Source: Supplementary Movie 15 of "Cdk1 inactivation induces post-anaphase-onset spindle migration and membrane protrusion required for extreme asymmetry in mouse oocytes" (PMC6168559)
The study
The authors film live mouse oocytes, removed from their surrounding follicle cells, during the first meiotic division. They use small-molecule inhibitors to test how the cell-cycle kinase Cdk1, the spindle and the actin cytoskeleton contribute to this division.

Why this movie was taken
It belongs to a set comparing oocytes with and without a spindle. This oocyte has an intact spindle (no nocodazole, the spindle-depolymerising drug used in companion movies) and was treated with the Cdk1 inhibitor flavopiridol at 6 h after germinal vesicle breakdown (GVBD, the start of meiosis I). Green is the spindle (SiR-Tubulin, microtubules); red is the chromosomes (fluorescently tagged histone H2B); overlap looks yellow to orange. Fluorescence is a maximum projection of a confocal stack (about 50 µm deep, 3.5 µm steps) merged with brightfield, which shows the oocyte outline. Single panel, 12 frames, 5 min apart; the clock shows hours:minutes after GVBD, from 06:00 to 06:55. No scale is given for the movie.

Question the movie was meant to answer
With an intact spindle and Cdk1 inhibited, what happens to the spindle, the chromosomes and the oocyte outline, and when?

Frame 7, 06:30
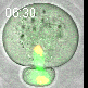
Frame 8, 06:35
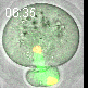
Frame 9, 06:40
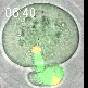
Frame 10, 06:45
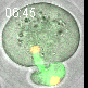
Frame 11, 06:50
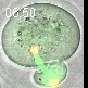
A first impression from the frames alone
Microtubules spread through the polar body while the oocyte's half-spindle wastes to a thin strand. Seen: from 06:35 SiR-Tubulin reaches the polar-body cortex and one lobe. Over the same period the oocyte-side array narrows, its pole beyond the chromosomes is gone, and H2B shows without tubulin overlap at the edges of the inner set. The outer set stays embedded in tubulin. The background predicts nothing about two products of one spindle behaving oppositely in the same inhibitor. Notes on companion movies report a similar contrast after flavopiridol at 4 h, and a more compact polar-body half-spindle in untreated and vehicle-treated oocytes. Inference: when Cdk1 stays low, local cytoplasm or a cortical signal may set microtubule stability, or tubulin and stabilisers may be concentrated in the small cell. Saturation means only extent can be compared, and polar-body rotation may exaggerate the spread.

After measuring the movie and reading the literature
Polar body keeps microtubules; oocyte side thins
After a mouse egg cell divides with its main division kinase blocked, the spindle half left in the egg thins to a strand, as it also does without the drug, while the tiny discarded cell keeps a broad fan of microtubules that was already there as it formed.

The decisive tests, polymer amount and turnover in both cells, cannot be run on these clipped projections. What follows concerns shape only.

When a mouse oocyte finishes meiosis I, one spindle is shared between a very large cell and a very small one. In this flavopiridol-treated oocyte the shares look different by 06:55: a thin strand in the oocyte and a broad green mass in the polar body.

The oocyte half does thin. Its width falls from about 17 to 9 pixels between 06:20 and 06:55, and its area halves. The array beyond the inner chromosomes shrinks from 15 pixels at 06:05 to zero by 06:30. But this is what dividing oocytes do: both of two DMSO movies thin as much or more, and in Movie 8 the inner chromosomes lose green overlap while the outer ones keep it. The paper plots the earlier part of this sequence in untreated oocytes.

The polar-body half does not keep spreading. Green covers about 72% of the polar body at 06:20, 83% at 06:35 and 72% at 06:55. Meanwhile the outer chromosomes move about 14 pixels sideways, carrying an existing fan into one lobe. Clipping and higher gain prevent comparison of filled area with DMSO movies. The width contrast between the halves is larger in DMSO Movie 13 than here.

Something remains. Fig. 3d's spindle channel shows the strand and fan in this oocyte at 06:45, and mostly fan at 08:20; Fig. 3f shows an array in the polar-body region at 12:00. Counting oocytes, the contrast is visible in three of four given flavopiridol and seen after polar body formation: Movies 15 and 17 and Suppl. Fig. 8b, where it fades. Movie 9 lacks it. With an APC inhibitor added, green stays on both sides. DMSO polar bodies also keep tubulin, though there the oocyte rebuilds a spindle.

My explanation is inference: the polar body inherits a large half-spindle in a small volume, and with Cdk1 low the oocyte does not enter meiosis II. The nearest paper, with the same drug and dose, found oocytes in an interphase-like state with a diffuse network and a persistent central spindle; the source paper cites such a state and eventual collapse. What neither discusses, in the passages read, is whether the polar-body array outlasts the oocyte's. A true stability difference is possible, about 15%. This is mostly normal telophase plus an unremarked feature of published panels.

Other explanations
A. Real local difference in microtubule stability between the two cells under Cdk1 inhibition: about 15%. Tests it needs (3D polymer amount, turnover, washout) cannot be run on these files. FOR: contrast in 3 of 4 flavopiridol oocytes seen after polar body formation (Movies 15 and 17, the oocytes of Fig. 3d and 3f, and Suppl. Fig. 8b; not Movie 9). AGAINST: Movie 9; a larger width ratio in DMSO Movie 13; in Fig. 2g (APC inhibitor plus flavopiridol, 08:35) green remains on both sides of the neck; Fig. 3f at 12:00 shows diffuse green in the oocyte, so its microtubules may disperse rather than vanish.
B. Gain, clipping, projection and polar-body roll exaggerate the fan: about 50% as a contributor, 10% as the whole cause. FOR: checks. AGAINST: separate channel in Fig. 3d, although it also looks saturated.
C. SiR-Tubulin stabilises or concentrates in the small cell: about 10%. FOR: established taxane-based chemistry. AGAINST: authors report similar spindle dimensions with MAP7-GFP. No late polar body with flavopiridol and another reporter was found, so untested.
D. Flavopiridol causes the thinning: rejected, 2 of 2 DMSO movies thin.

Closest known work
Nearest: PMC4418673 (opened; mouse oocytes, same 5 µM flavopiridol). Treatment at 9 h gives a polar body joined to the oocyte by a persistent central spindle (33 of 38), a nucleus and a diffuse microtubule network in the oocyte. Same: no second spindle, persistent linking bundle. Different: fixed after 20 h; passages read do not describe polar-body microtubules; its 6 h treatment gave no polar body (n = 25). Left as new: only the unmeasured impression that the polar-body array outlasts the oocyte's.
PMC6168559 (source, opened): same oocyte in Fig. 3d, contrast not discussed.
PMC7341875 (keyword check only): no match for telophase, half-spindle or flavopiridol.
PMC10979585, PMC4652202, PMC5171826 (not opened; abstract openings): midbody localisation at telophase in mouse oocytes; related stage only.

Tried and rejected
Drug-specific thinning: rejected, 2 of 2 DMSO movies thin. Progressive polar-body spread: green fraction roughly flat. Width ratio as a drug effect: came out against, larger in DMSO Movie 13. The pole measure in a check was noisy; the stricter one in a check finds the visible early pole (10-15 px) and then its loss. Movie 9 ratios were meaningless (0.3 to 41) because of weak signal and glare, so it is judged by eye. Output for Movies 17 and 2 was truncated and not rerun; both are judged by eye. Intensity comparison abandoned because of clipping.

